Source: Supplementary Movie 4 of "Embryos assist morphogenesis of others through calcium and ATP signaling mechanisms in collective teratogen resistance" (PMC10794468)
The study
The authors raise Xenopus laevis embryos in groups of different sizes, expose them to agents that disturb development, and test whether and how embryos influence one another. In a separate assay they image calcium in embryos sharing a small pool of medium.

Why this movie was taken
It belongs to the calcium imaging assay. Instead of injuring a neighbouring embryo, a bolus of ATP is added to a channel holding a single uninjured embryo. The embryo (assay stage NF 10-12) carries the calcium reporter GCaMP6s, from injected mRNA; the signal is shown in grey and is brighter when calcium rises. There is one panel: the embryo is on the right side of an acrylic channel (4.6 × 1.6 × 2.5 mm) filled with 0.1x MMR medium, and the ATP site is labelled with an arrow on the left. The stated imaging rate is one image every 2 s. The printed clock runs from 00:00 to 19:40 (min:s). Whether 00:00 is the exact moment of ATP addition is not stated. Scale bar 500 µm.

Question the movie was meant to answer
Does the calcium signal in an uninjured embryo change after ATP is added to the medium, and if so, where and when?

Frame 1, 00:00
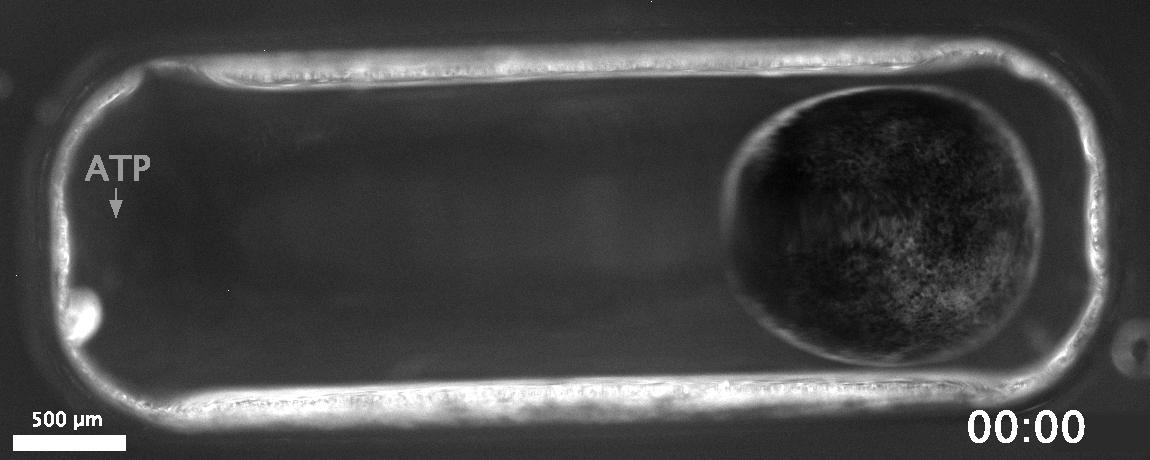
This gastrula-stage Xenopus embryo is at a low calcium baseline. GCaMP6s is dim over most of the surface, with only a mottled, somewhat brighter area on the side away from the ATP site. One frame cannot tell whether that area holds more calcium or simply more reporter, since injected mRNA is inherited unevenly and pigment and yolk mask fluorescence. The smooth bright rim is probably the embryo's edge or its vitelline envelope rather than a calcium signal.

The exposed surface is an epithelium of ectodermal cells, over yolky cells in the vegetal half. Resting cells keep cytosolic calcium near 100 nM by pumping it out or into the endoplasmic reticulum. In many animal cells, extracellular ATP, a signal released by damaged neighbours, opens P2X channels or activates P2Y receptors, which release stored calcium through IP3. Gap junctions or further ATP release can then relay the rise from cell to cell.

Here ATP stands in for an injured neighbour, testing whether this one molecule is enough. The embryo's near side lies about 2.7 mm from the ATP site. Diffusion alone would need hours to equalise that gap, so a response within minutes would imply flow from the bolus or high sensitivity to the first ATP arriving. If ATP acts directly, the facing side should respond first.

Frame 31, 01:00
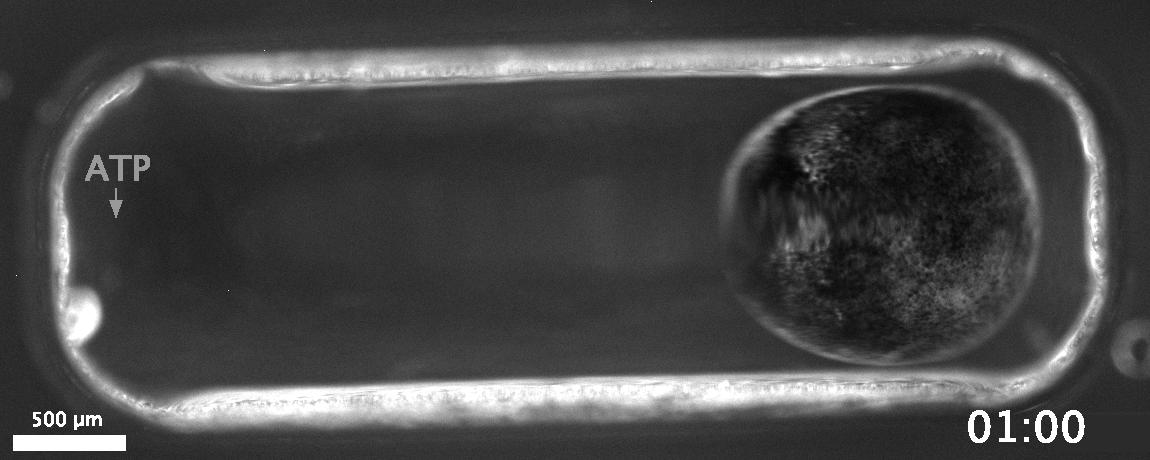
Surface cells on the side facing the ATP are now raising their cytosolic calcium. Before that, the only event is one small spot on the lower far side: it brightens from about 00:06, peaks near 00:16 and fades over the next 40 s without recruiting a neighbour. This is probably a spontaneous transient in a single cell, separate from the response. From about 00:38 a few cell-sized spots of GCaMP6s brighten on the facing side, and by 01:00 they have become two patches whose leading edge advances away from the ATP at roughly 10 µm/s.

The facing-side start fits ATP acting directly, probably through purinergic receptors; in gastrula ectoderm, ATP-induced contraction needs the G-protein-coupled receptor P2Y2 (PMC12516192). Two patches separated by dim tissue suggest a trigger shared through the medium, although pigment or sparse reporter could hide a connection.

As the first cells fire, the embryo's surface begins to creep toward the ATP, by only about 5 µm, far too little to mimic the calcium rise. Flow from the bolus would push it the other way, so this may be the start of a contraction. The mottled far side is essentially unchanged.

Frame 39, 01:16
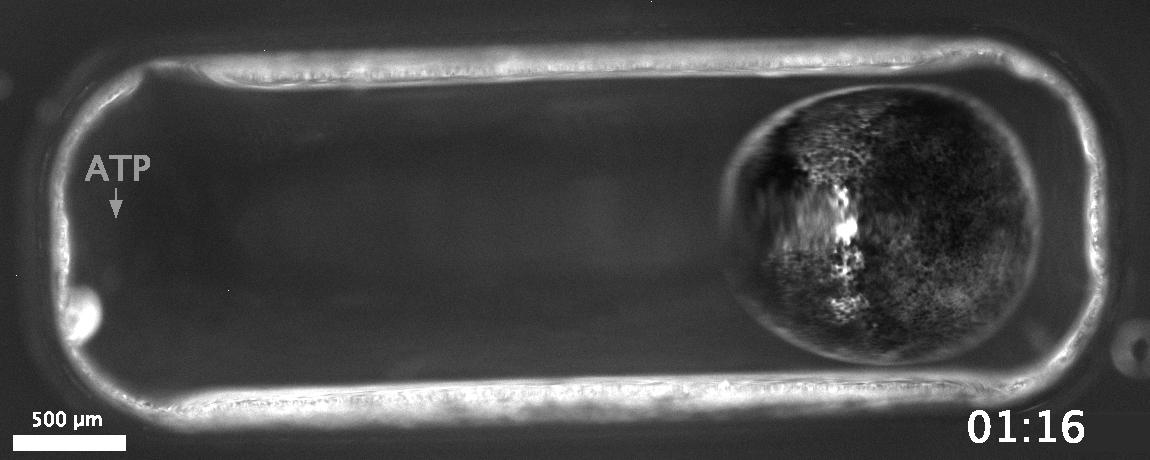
The calcium rise has spread into a nearly continuous band of surface cells running crosswise to the channel, and it is strengthening there. By about 01:06, new cells just ahead of the first patches have brightened, and a third group, only a faint spot at 01:00, has grown toward the other flank. Tissue between the groups then fills in, while the central cells become by far the brightest.

The earliest detectable GCaMP6s rise advances through the centre by about 150 µm in these 16 s, at 9–10 µm/s, with no real pause; each cell then takes some 20 s to climb, so bright signal trails the true front. A front that is nearly straight across the embryo fits ATP sweeping over many cells in parallel, with local relay possibly closing the gaps.

The brightest stripe may partly reflect richer reporter or less pigment. Cells behind it stay raised, and the far half remains at baseline.

The surface slides about 10 µm further toward the ATP, and unfired far-side cells are carried along. In other gastrulae, ATP given to one side makes the whole surface contract toward it (PMC6424563), so the calcium rise is probably already driving actomyosin here.

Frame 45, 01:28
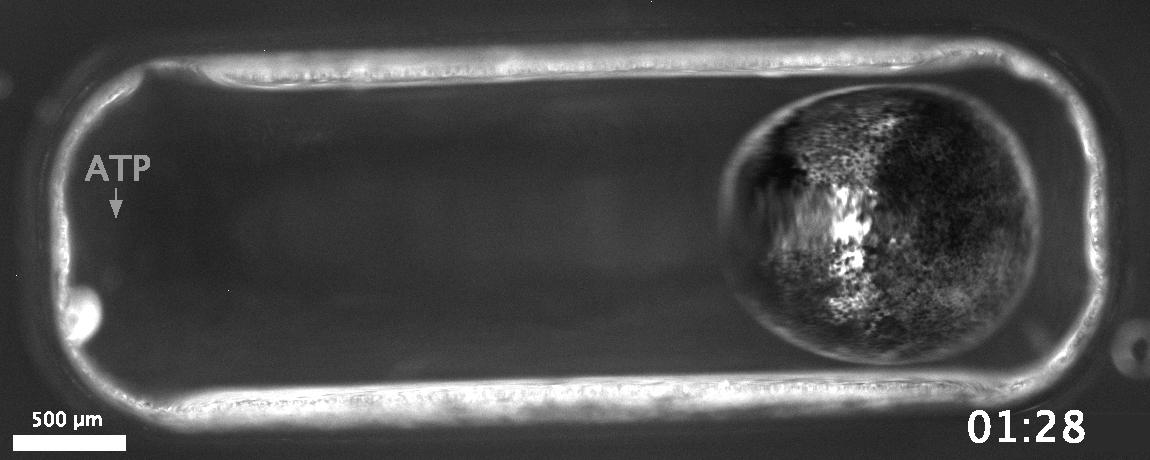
The calcium rise is still recruiting surface cells away from the ATP, and its front is slightly bowed. The upper flank leads, as GCaMP6s brightens along an oblique strip that advances by roughly 90–110 µm. The centre lags, gaining about 40 µm, mostly from 01:22 when a small group of cells just ahead lights up. The lower groups advance about 70 µm and widen.

Local speeds of about 3–9 µm/s around a common average suggest one front crossing cells with different thresholds, set by arriving ATP, by relay from neighbours, or both. Faster flow beside the wall or more sensitive cells there could explain the flank's lead.

By 01:28 a few cell-sized spots, separated from the central front by dim tissue, are also brightening. They may be sensitive cells sensing ATP directly, though masking by pigment could hide a link. Cells behind the front remain raised, so clearance has not yet overtaken calcium supply, and most of the far half stays at baseline.

The surface slides a further 7 µm or so toward the ATP as more cells fire.

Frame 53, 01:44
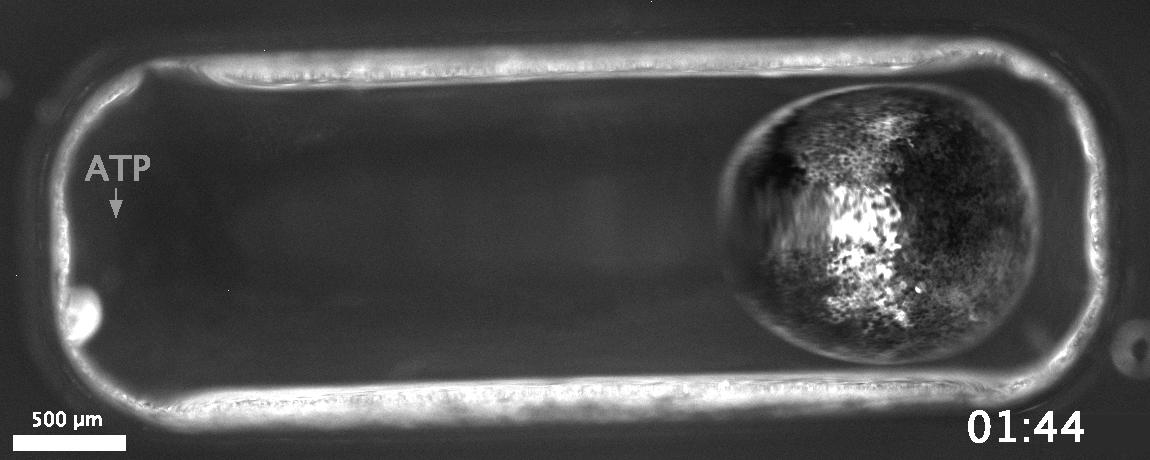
The calcium wave is now crossing the middle of the embryo. The central front advances about 130 µm in 16 s (roughly 8 µm/s), narrowing the upper flank's lead. The upper strip slows to about 5–7 µm/s but is still ahead, and the lower groups merge and extend away from the ATP. Each band of the embryo has averaged 7–8 µm/s so far, so the front behaves as one steady sweep with local delays. This suits ATP carried over the surface, although relay from cell to cell could also give a constant speed.

The isolated spots seen at 01:28 strengthen into one bright, probably single-cell site, which the front reaches by about 01:42. Another lights up ahead of the lower groups from about 01:34, yet its neighbours stay dim through 01:44. These sites look like low-threshold cells responding to ATP themselves, rather than strong sources of relay, though one could also be a shed cell.

GCaMP6s stays high behind the front, but near-saturation in the centre hides any modest decline there. The surface slides another 12 µm or so toward the ATP, consistent with continuing contraction of the cells already activated.

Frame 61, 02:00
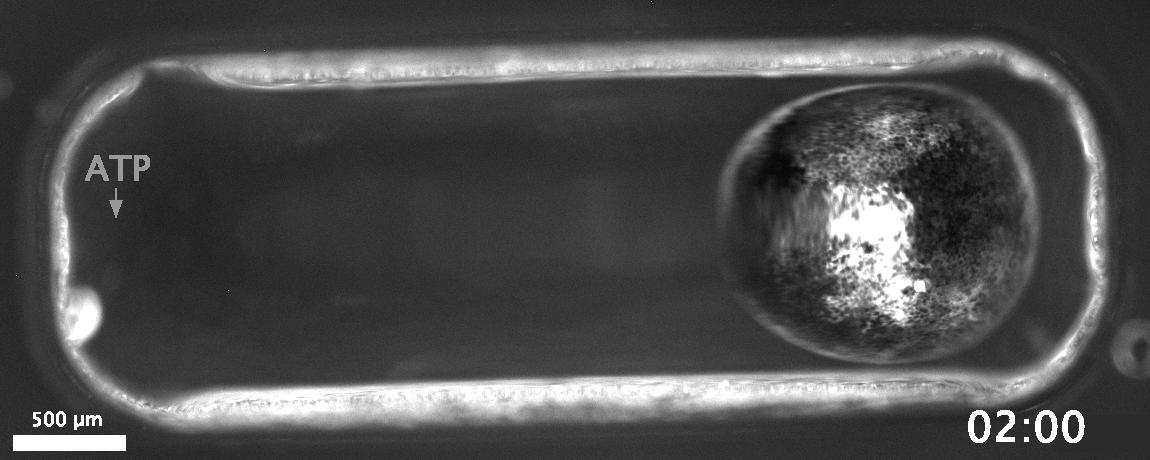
The calcium wave keeps recruiting surface cells, while the first cells to fire begin to lose calcium. The central front advances about 70 µm (4–5 µm/s) as dim cells along its edge fill in; both flanks advance 110–130 µm at 7–8 µm/s and stay ahead of the centre. Differences of this size fit one front crossing cells with different thresholds as ATP arrives, relayed signals build up, or both.

The isolated lower cell goes from a partly bright half-moon to a filled polygon by 01:50. This looks like calcium spreading through one epithelial cell within about 15 s, and makes a shed cell less likely. Faint signal appears beside it, so weak local relay is possible, although the approaching main front could explain both.

On the facing side, GCaMP6s falls by roughly a fifth of its rise in the lower part. These cells peaked near 01:30, so stores have probably released most of their mobile calcium and pumping is gaining. The central far half stays at baseline.

The surface has now slid about 40 µm toward the ATP, and the embryo's outline bulges that way.

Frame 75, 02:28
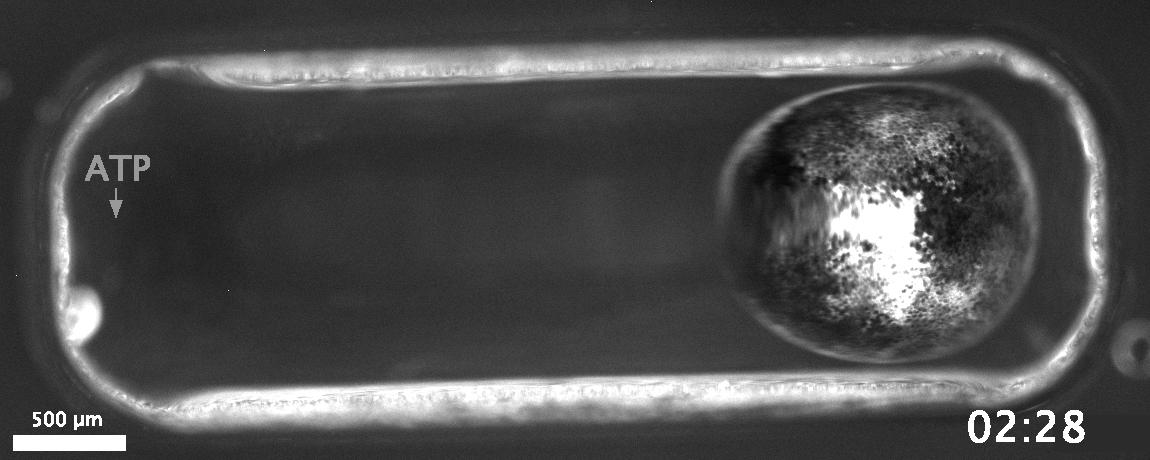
The calcium response changes from a solid advance to scattered recruitment as it enters the far half, while early cells partly recover behind it. The main central edge gains only about 20 µm in 28 s, while gaps behind it fill in. From about 02:10, small, cell-sized GCaMP6s spots appear in the dark sector between the upper flank and the centre. By 02:28 they reach almost 200 µm beyond the central edge, and a few more light up just ahead of it. Many are separated by dark tissue, which fits the most sensitive cells crossing threshold as a dilute ATP supply arrives, with weak relay to neighbours. Pigment could also hide responding cells between them.

The lower flank extends, and the main front now surrounds the isolated cell, which stays saturated and merely loses its contrast as neighbours catch up.

On the facing side GCaMP6s has fallen clearly from its first peak, by about 40% of the rise in the lower part, and stops falling by about 02:20. The upper flank and the near centre have dipped too. A first surge, probably store release, is therefore ending in the order in which cells fired.

The surface, now about 50 µm nearer the ATP, has almost stopped sliding.

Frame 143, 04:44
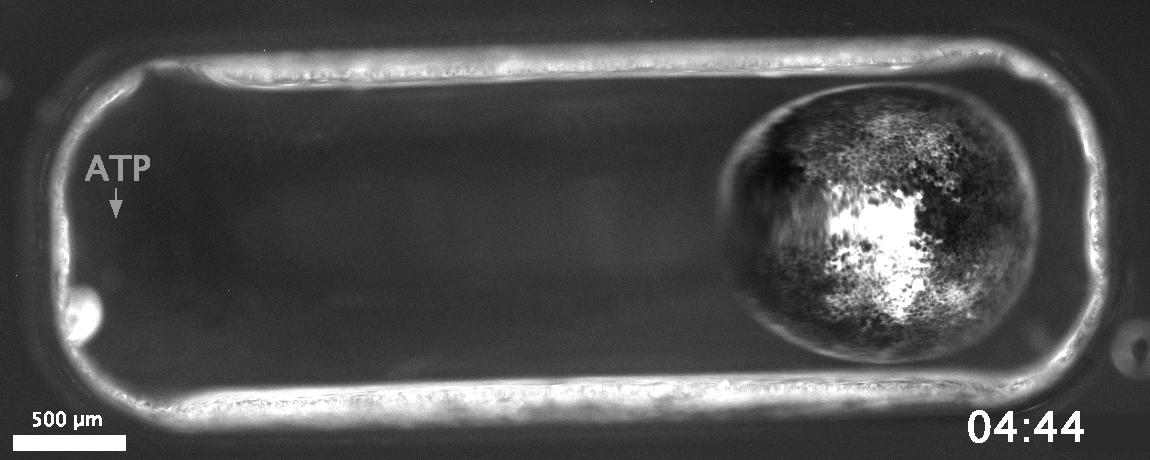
The calcium response has become biphasic: after the first surge, cells partly recover, rise again and settle on a slowly declining plateau. GCaMP6s loses roughly a quarter of its first rise in unsaturated tissue, with the low point passing from the facing side at about 02:20 to the far side near 03:50, and then regains about half of that loss over the next minute. Because the dip follows the order of firing, it belongs to each cell's response: probably store release, then calcium entry or renewed release while ATP persists. Tissue strain could alter brightness too, but by less than this.

Recruitment is largely over by about 02:50, after scattered cells between the upper flank and centre join; the gap between the centre and lower flank brightens only modestly by about 03:14. The formerly isolated cell stays saturated throughout and stands out again from about 03:58 only because its neighbours fade. By 04:44, dim gaps widen in the central and lower tissue, so pumping is beginning to win.

The sharp, straight central edge recruits no further. It may mark a clone with more reporter. The surface reaches its greatest displacement at about 03:20, then starts to recoil, as if contraction is relaxing.

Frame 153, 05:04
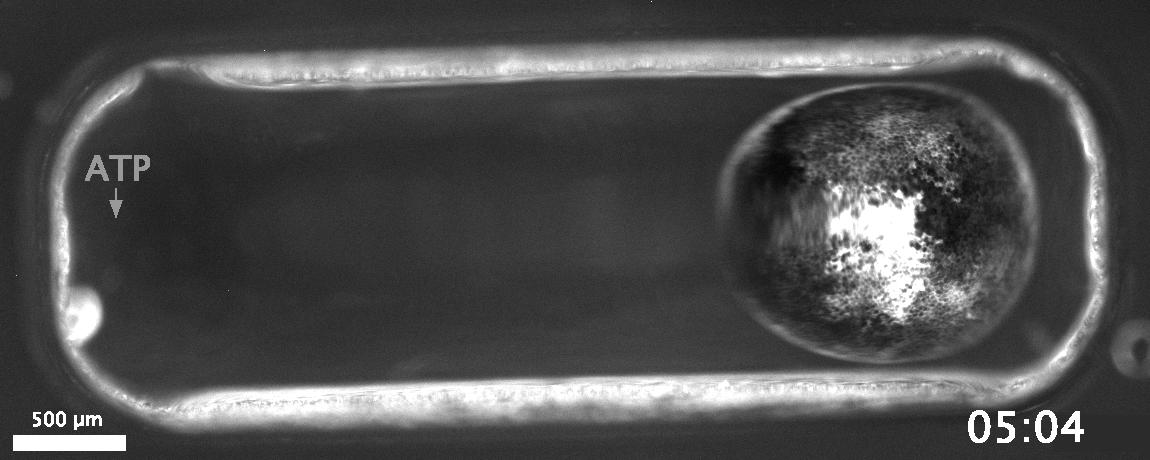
The calcium response stays on its plateau, with no new wave and no clear recovery over these 20 s. A brief dimming between about 04:46 and 05:02 affects the whole field, channel walls included, so it comes from the lamp and not from the cells. GCaMP6s remains high across the central tissue and both flanks, the sharp central edge does not advance, and the dark far sector recruits no further cells. Any dimming in the lower flank is slight. The formerly isolated cell is still a saturated polygon, now more than three minutes after it filled.

Holding this level for minutes requires calcium supply to keep pace with pumping. Lingering ATP acting on its receptors, with entry through the plasma membrane once stores run down, would probably do this, but the movie cannot separate entry from release. Near-saturation in the centre could also hide a slow decline there. If recovery has begun, as the widening gaps at 04:44 suggested, it proceeds over minutes, much more slowly than the rise.

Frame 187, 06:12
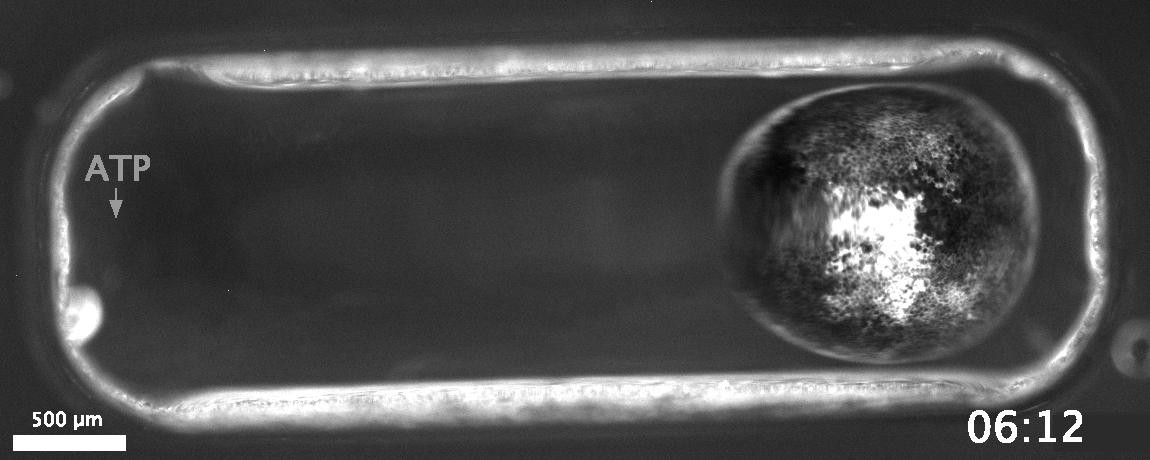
The calcium response remains on its plateau, with only a slight, patchy decline over these 68 s. In the lower central tissue, formerly near-uniform GCaMP6s signal gradually breaks into bright cells among dimmer ones, and the lower flank looks slightly greyer. The tissue that fired first falls most: the facing side loses about a seventh of its remaining rise, against only a few percent in the lower centre and lower flank. This supports the slow recovery suggested at 04:44: individual cells probably reduce calcium supply or pump it out at different rates, perhaps because their receptors desensitise or their remaining ATP exposure differs. Photobleaching could contribute, and saturation may conceal a decline in the brightest cells.

The sharp central edge stays in place, the dark far sector recruits no more cells, and the formerly isolated cell remains a saturated polygon, more than four minutes after it filled. Neighbours at different brightness suggest that gap-junctional exchange, if present, is not evening out calcium, although unequal reporter or pigment could look the same. No repeated wave appears, so the tissue behaves as if under sustained stimulation rather than pulsing in concert.

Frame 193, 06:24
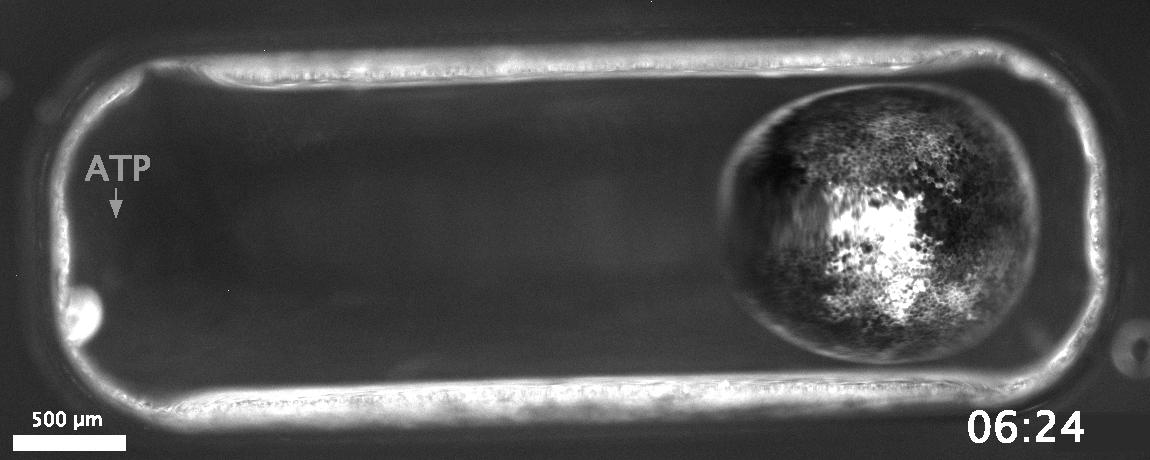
The calcium response holds its plateau, and nothing changes over these 12 s beyond frame-to-frame flicker. GCaMP6s stays high across the centre and more moderate on both flanks, the sharp central edge stays put, the dark far sector recruits no cells, and the formerly isolated cell remains a bright polygon. The slow decline seen up to 06:12 is therefore too gradual to detect here, which fits calcium removal only slightly outpacing supply, and makes rapid synchronous oscillation unlikely at this stage.

Along the lower flank and the far edge of the upper flank, many cells show brighter outlines around darker middles, forming a honeycomb. Calcium could be higher near the membrane, but over minutes diffusion should largely even out such differences within a cell. Pigment or yolk masking the cell middles is a likelier explanation, so some of the patchiness I attributed to unequal recovery may be optical.

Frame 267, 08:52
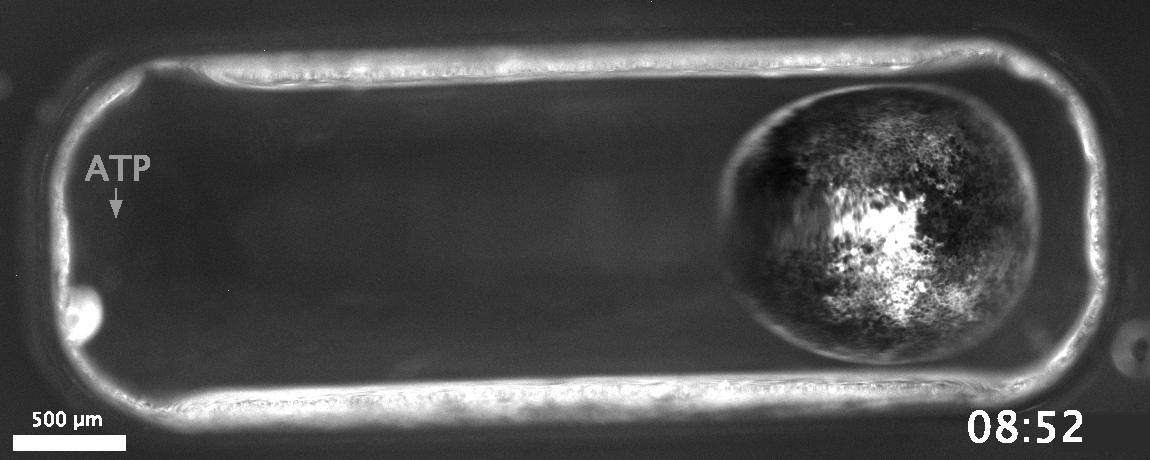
The embryo's surface cells are now slowly lowering their calcium, and the decline reaches the bright centre. Over these 148 s GCaMP6s fades gradually, without a retreating front. The saturated central patch thins from within as separate darker cells appear, and the lower centre, both flanks and the scattered cells along the upper flank's far edge also dim. Recovery in place, at different rates in neighbouring cells, fits local pumping overtaking supply, probably as ATP is diluted or broken down, or as receptors desensitise. Photobleaching may contribute, though uniform bleaching would not by itself explain the uneven fading.

The formerly isolated cell, saturated since 01:50, starts to fade only after about 07:30, shrinking from its margin while its core stays bright to 08:52. The first cell to fire in its neighbourhood therefore does not recover first; it may also simply hold more reporter.

The sharp central edge stays with the same cells and the dark far sector recruits no cells. The surface keeps drifting back from the ATP, by about 7 µm here, as the calcium falls. Calcium is still well above baseline, so recovery is partial.

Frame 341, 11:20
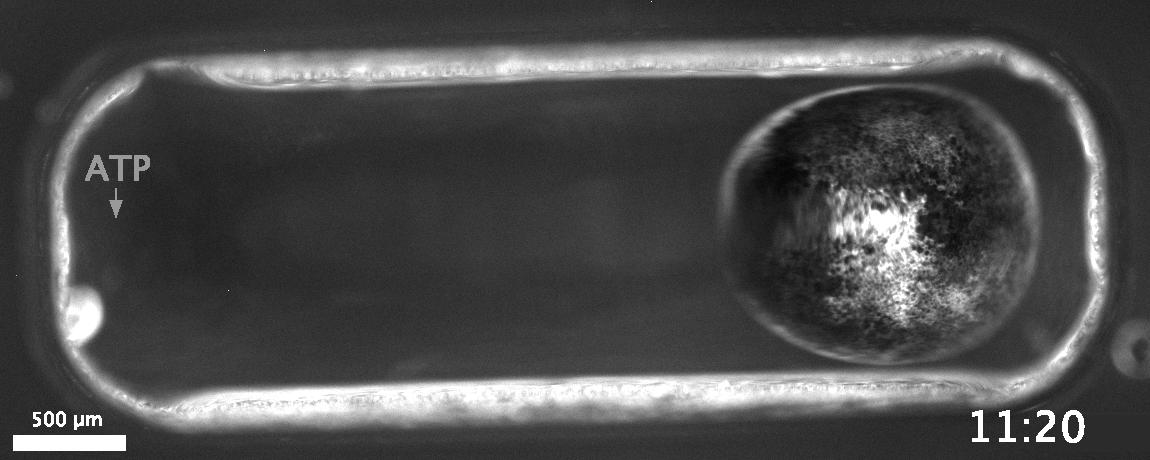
The surface cells go on lowering their calcium, still gradually and in place. Over these 148 s, the saturated central patch breaks up further as more dark cells and gaps show through it, and the lower centre and upper flank also grey. The formerly isolated cell, bright since 01:50, shrinks to a small pale spot by about 10:06 and by 11:20 barely stands out from its neighbours, so its single, long elevation is now ending with theirs.

GCaMP6s releases calcium within seconds, so a decline lasting minutes reflects the cells rather than a slow sensor. Pumps can usually clear a brief pulse much faster, which suggests that supply is tapering rather than stopping, probably as ATP is diluted or degraded by surface enzymes, or as receptors desensitise. The faint mottled far side changes little, which argues mildly against bleaching alone, although its signal may not be reporter.

The sharp central edge stays with the same cells, with no second wave. The centre is still well above baseline.

